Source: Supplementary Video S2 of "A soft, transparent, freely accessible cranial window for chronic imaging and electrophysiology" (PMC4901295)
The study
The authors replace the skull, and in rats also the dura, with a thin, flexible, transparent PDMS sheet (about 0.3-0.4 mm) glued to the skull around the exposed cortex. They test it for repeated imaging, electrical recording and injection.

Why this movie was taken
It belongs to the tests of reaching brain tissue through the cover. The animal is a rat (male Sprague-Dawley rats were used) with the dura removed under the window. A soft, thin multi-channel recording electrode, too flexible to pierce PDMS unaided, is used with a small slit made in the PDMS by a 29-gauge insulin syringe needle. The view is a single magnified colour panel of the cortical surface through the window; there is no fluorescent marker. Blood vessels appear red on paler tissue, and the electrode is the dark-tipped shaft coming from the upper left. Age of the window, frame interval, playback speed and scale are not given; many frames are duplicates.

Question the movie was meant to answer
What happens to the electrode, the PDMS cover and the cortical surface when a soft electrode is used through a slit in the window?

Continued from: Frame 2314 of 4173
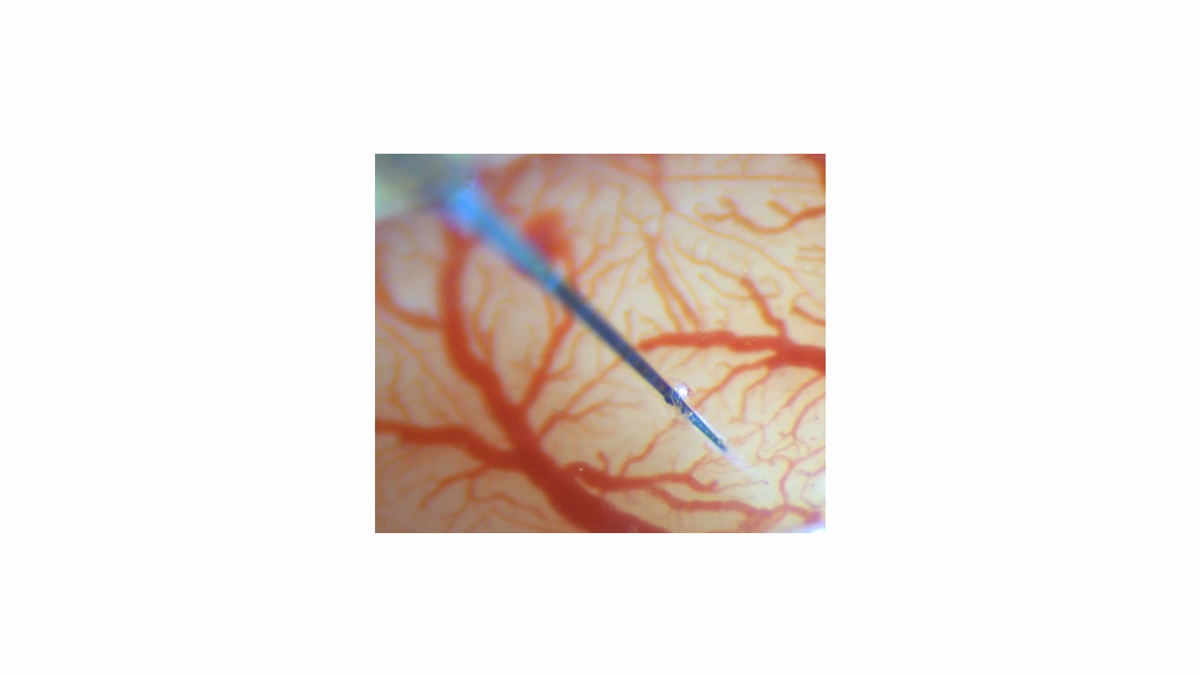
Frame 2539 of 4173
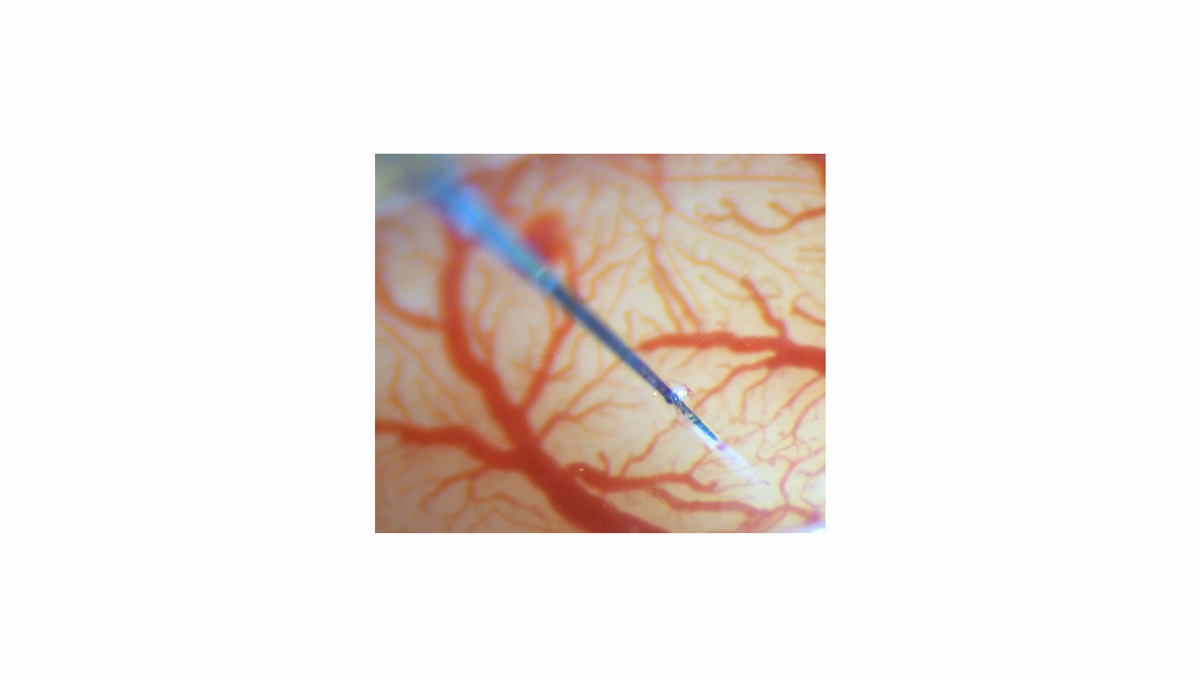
Withdrawal uncovers a small red spot on the cortex, directly over the fine vessel that the tip had crossed and compressed. The spot emerges from beneath the retreating tip late in the interval. It looks pinkish through the pale streak, but when the streak fades for a moment, as it does with breathing, a distinct red spot remains at the tip. It is therefore not a coloured reflection, and no such spot was visible there before the tip arrived. A pinpoint bleed from the injured vessel is the likeliest reading; blood pooled inside the recovering vessel is possible.

The streak dims or almost vanishes on breaths while the vessels under it stay clear, so it behaves as angle-dependent glare from the PDMS rather than blanched cortex.

The dark segment beyond the slit shortens by roughly a fifth, and the electrode sites on it retreat equally, confirming real withdrawal. Small outward tugs on the distant vessels still accompany the pulls and then relax, so the lips grip and slip alternately. Neighbouring fine branches are almost back in place and the faded vessel continues to recover. Larger vessels stay filled, and the older red patch is unchanged.

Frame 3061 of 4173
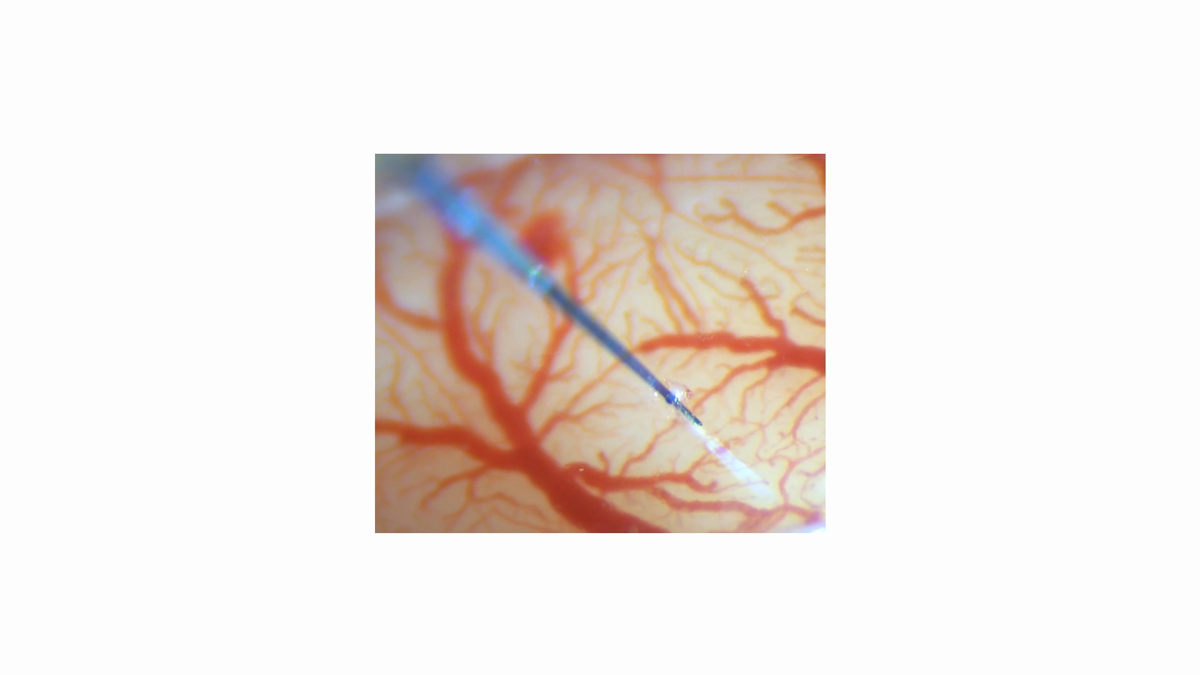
The electrode is being withdrawn slowly through the slit, and the cortex returns to its resting shape. The dark segment beyond the slit shortens gradually to roughly half, and the electrode sites visible on it move back with its end, so most of this is real withdrawal. The lips keep their place. Outward tugs on the distant vessels become small and disappear on average, so the silicone now lets the shank slip with little drag.

The fine vessel compressed earlier has regained nearly its original contrast, and the branches around it lie within a small fraction of the shank's width of where they began. The local loss of contrast was therefore reversible, as expected of brief compression or defocus rather than lasting blockage.

The red spot stays fixed on that vessel as the tip recedes. It shows through the streak as a pinkish mark and more strongly on breaths, when the glare weakens. It does not spread as free bleeding should, so any bleed is small and has probably stopped or is held under the pia. The streak reaches farther ahead as the tip withdraws, but its dependence on breathing still favours reflection. The older red patch is unchanged.

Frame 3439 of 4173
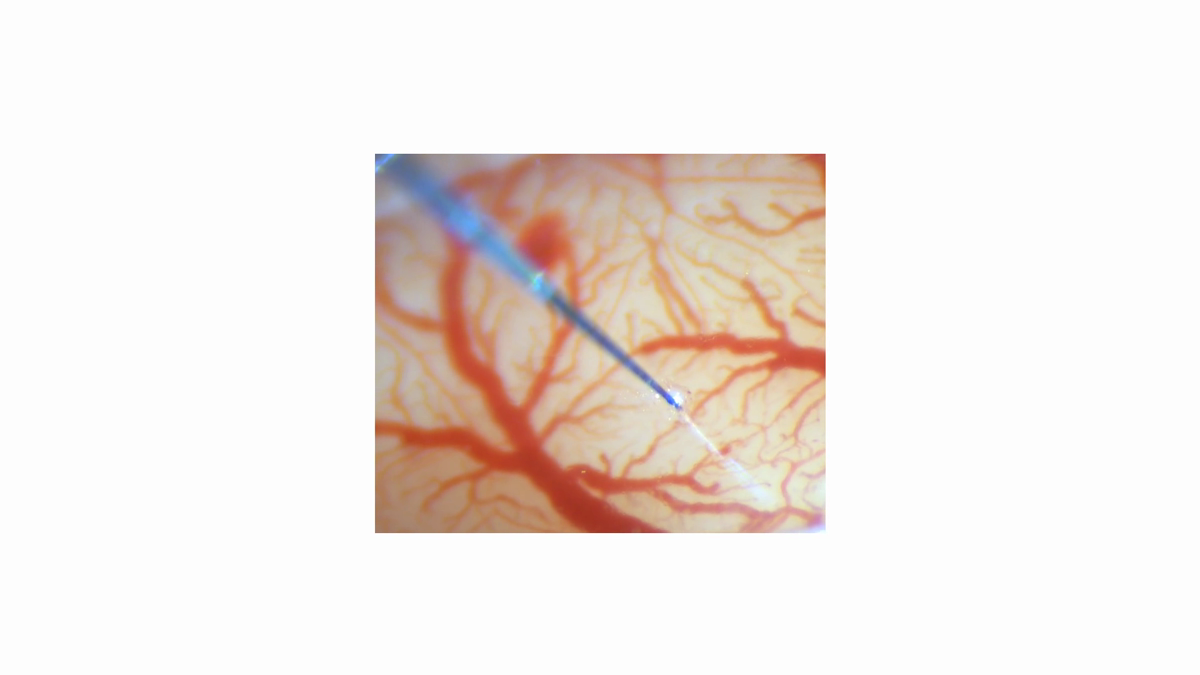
The electrode appears to be nearly out of the slit, and the cortex stays in place as it goes. The dark segment beyond the lips shortens steadily until its end lies almost at the slit. The shank's angle is changing too, so some of this may be foreshortening and full exit is not proven. The pial vessels no longer follow the probe by any clear amount, so neither the cover nor the pia is being pulled much.

The pale streak keeps its far end but thins late, first near the slit. It still lets vessels show through and still depends on the angle of the surface, so glare from the PDMS remains the best explanation; a groove left in the silicone could help to shape it.

As the glare thins, the red spot becomes sharp. It sits on the fine vessel that the tip had pressed, fixed relative to its neighbours, and is wider than that vessel was before insertion. A pinpoint bleed from tip contact is therefore more likely than an ordinary vessel seen end-on. It shows no clear spread beyond what the receding glare uncovers. Nearby branches stay filled and in place, so no continuing haemorrhage is visible.

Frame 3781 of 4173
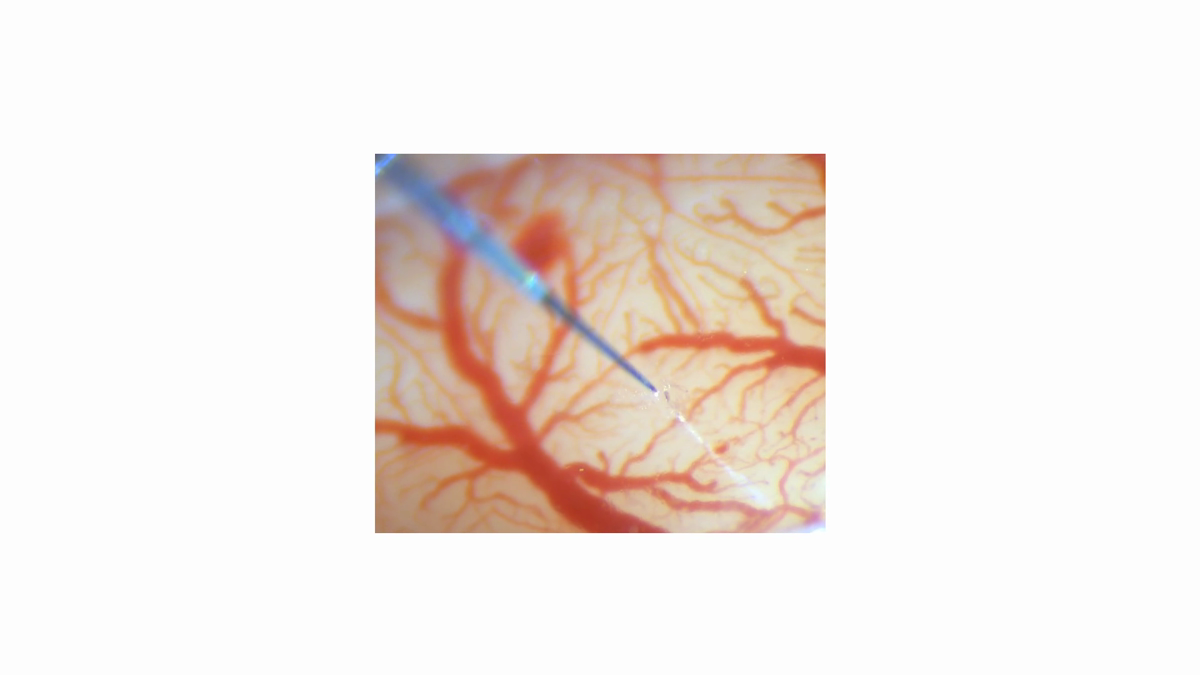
The electrode now leaves the slit, and the cortex shows no visible recoil. The tip backs off gradually until a small gap separates it from the slit mark, which stays put against the vessels as its glossy, raised lips shrink back to a small irregular mark. The elastic PDMS is probably closing once the shank no longer props it open.

The pale streak remains ahead of the slit as a thinner, broken line, although the shank no longer reaches it. A streak already lay there before the probe entered, so it is not by itself evidence of a new track. Glare from the PDMS, perhaps along a groove in its surface, fits best.

The red spot beside this line keeps its position on the fine vessel. Its visible area roughly doubles as the glare retreats from it, so most of the apparent growth is probably unmasking, though slight spread cannot be excluded. Nearby pial branches stay filled and in place, and no blood runs out along the path. Removing the probe would unplug an open vessel, so brisk bleeding is unlikely; a small earlier bleed remains the best reading.

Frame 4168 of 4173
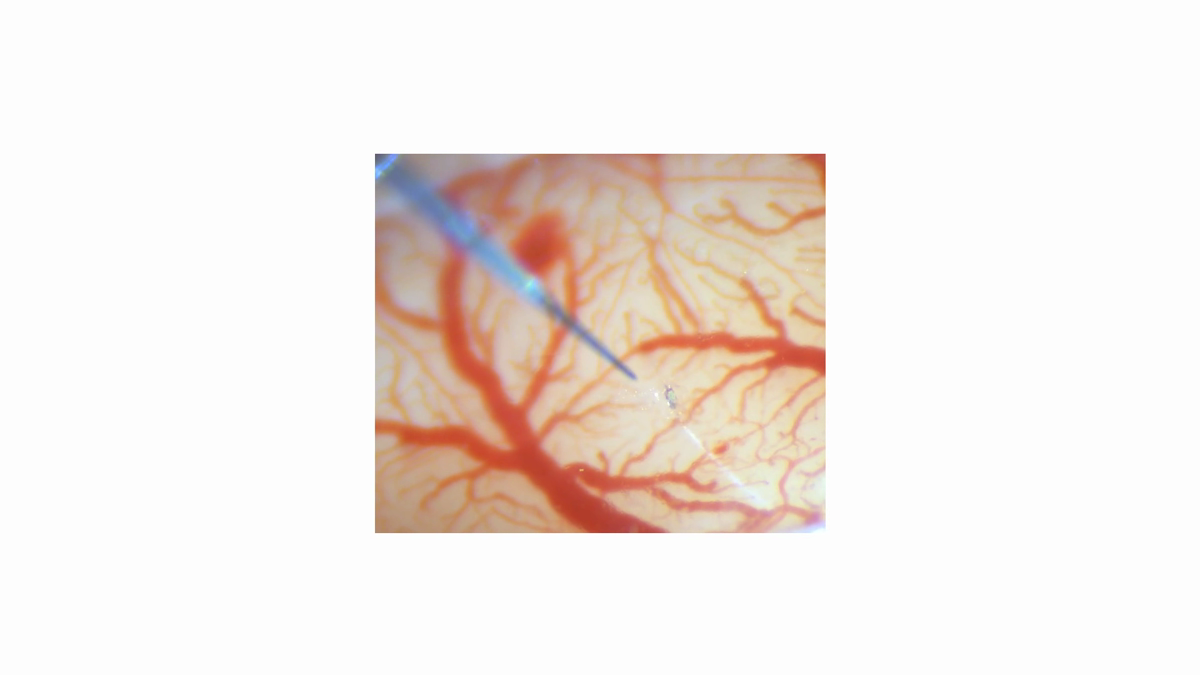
The electrode is now clear of the slit and the cortex shows no delayed movement. The tip backs away early, widening the gap to the slit, then holds almost still. Its end also softens in focus while the pial vessels stay sharp, as expected if it has lifted above the cover. The vessels lie almost exactly where they were before insertion, so the dimple was elastic or fully relaxed.

The slit is left as a distinct, dark-edged mark that stays put against the vessels. Elastic PDMS has probably brought the lips close together, but they may remain slightly uneven or ajar, and a view from above cannot test the seal. The pale line beyond it is now about as narrow as it has been, lying where it lay before entry, so it reports the cover's surface more than the probe's passage.

No blood or fluid visibly wells from the slit. The small red spot gains a little visible area early and is then steady, so bleeding is not continuing. It remains the one visible trace on the cortex: probably a pinpoint bleed at a fine pial vessel that the tip pressed. Larger vessels and neighbouring branches are filled and in place, and the older red patch is unchanged.

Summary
Pial vessels supply and drain the rat cortex, while the PDMS cover protects it and guides the probe through an elastic slit. The electrode waits outside at frame 1, engages the slit by about 235-370, and slides through. From about 500 to 667 vessels on both sides drift inward, more at a distance than at the tip, as if the cover were pressed onto the cortex. Near 680-784 the tip meets a fine pial vessel, which pales and moves. By 1207 the nearest branches are drawn in by about the tip's width, that vessel has lost about half its contrast, and the shank is bowed. Displacement peaks near 1300, then falls by about a fifth while the probe is held. It collapses around 1830-1885 as the probe is eased off, reverses slightly as the gripping slit lifts the cover, and is gone by about 2600-3000. The faded vessel recovers, but a red spot appears on it from about 2500 and stays. The probe clears the slit by 3781. Breathing shifts the whole field about every 40 frames throughout.

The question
The electrode passes the slit, bows under load and comes out apparently intact. The PDMS grips it, is pressed in during insertion and lifted during withdrawal, and keeps a small mark. The cortical surface dimples reversibly and ends almost exactly where it began. Larger vessels whose widths could be followed show no clear calibre change. The exception is the red spot, probably a pinpoint bleed where the tip pressed a fine vessel; it does not continue to spread. The pale streak behaves as glare: it is present before entry and dims or vanishes on many breaths during withdrawal. The authors' legend describes insertion into cortex and removal without leakage of cerebrospinal fluid. The movie supports loading of the pia and shows no fluid escaping, but it cannot measure depth, test the seal or report neuronal activity.

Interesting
First, the red spot lies on the vessel the tip reached at about 680, is absent before contact and shows through the glare later. I am confident that it is new, and moderately confident that it is blood outside a vessel. In mouse cortex under a window, one arteriole was punctured during electrode insertion (PMC7011942). Depth-resolved vascular imaging followed by histology would test this.

Second, the inward displacement relaxes while the probe is held. Viscoelastic brain is a natural explanation, but creep or slip in silicone, or refraction by the flexed sheet, could contribute. Pressing the cover without touching the pia, while imaging surface depth, would separate them.

Third, broad and local displacement part company: the broad load vanishes near 1885 while branches at the tip are still drawn in. Probably the broad part reports the cover and the local part the tip on the pia. Force measurement at the holder with depth imaging at both sites could test it.

The diffuse red patch beside a vessel predates insertion and stays stable; an old surgical bleed or a vein bending in depth would look alike here.

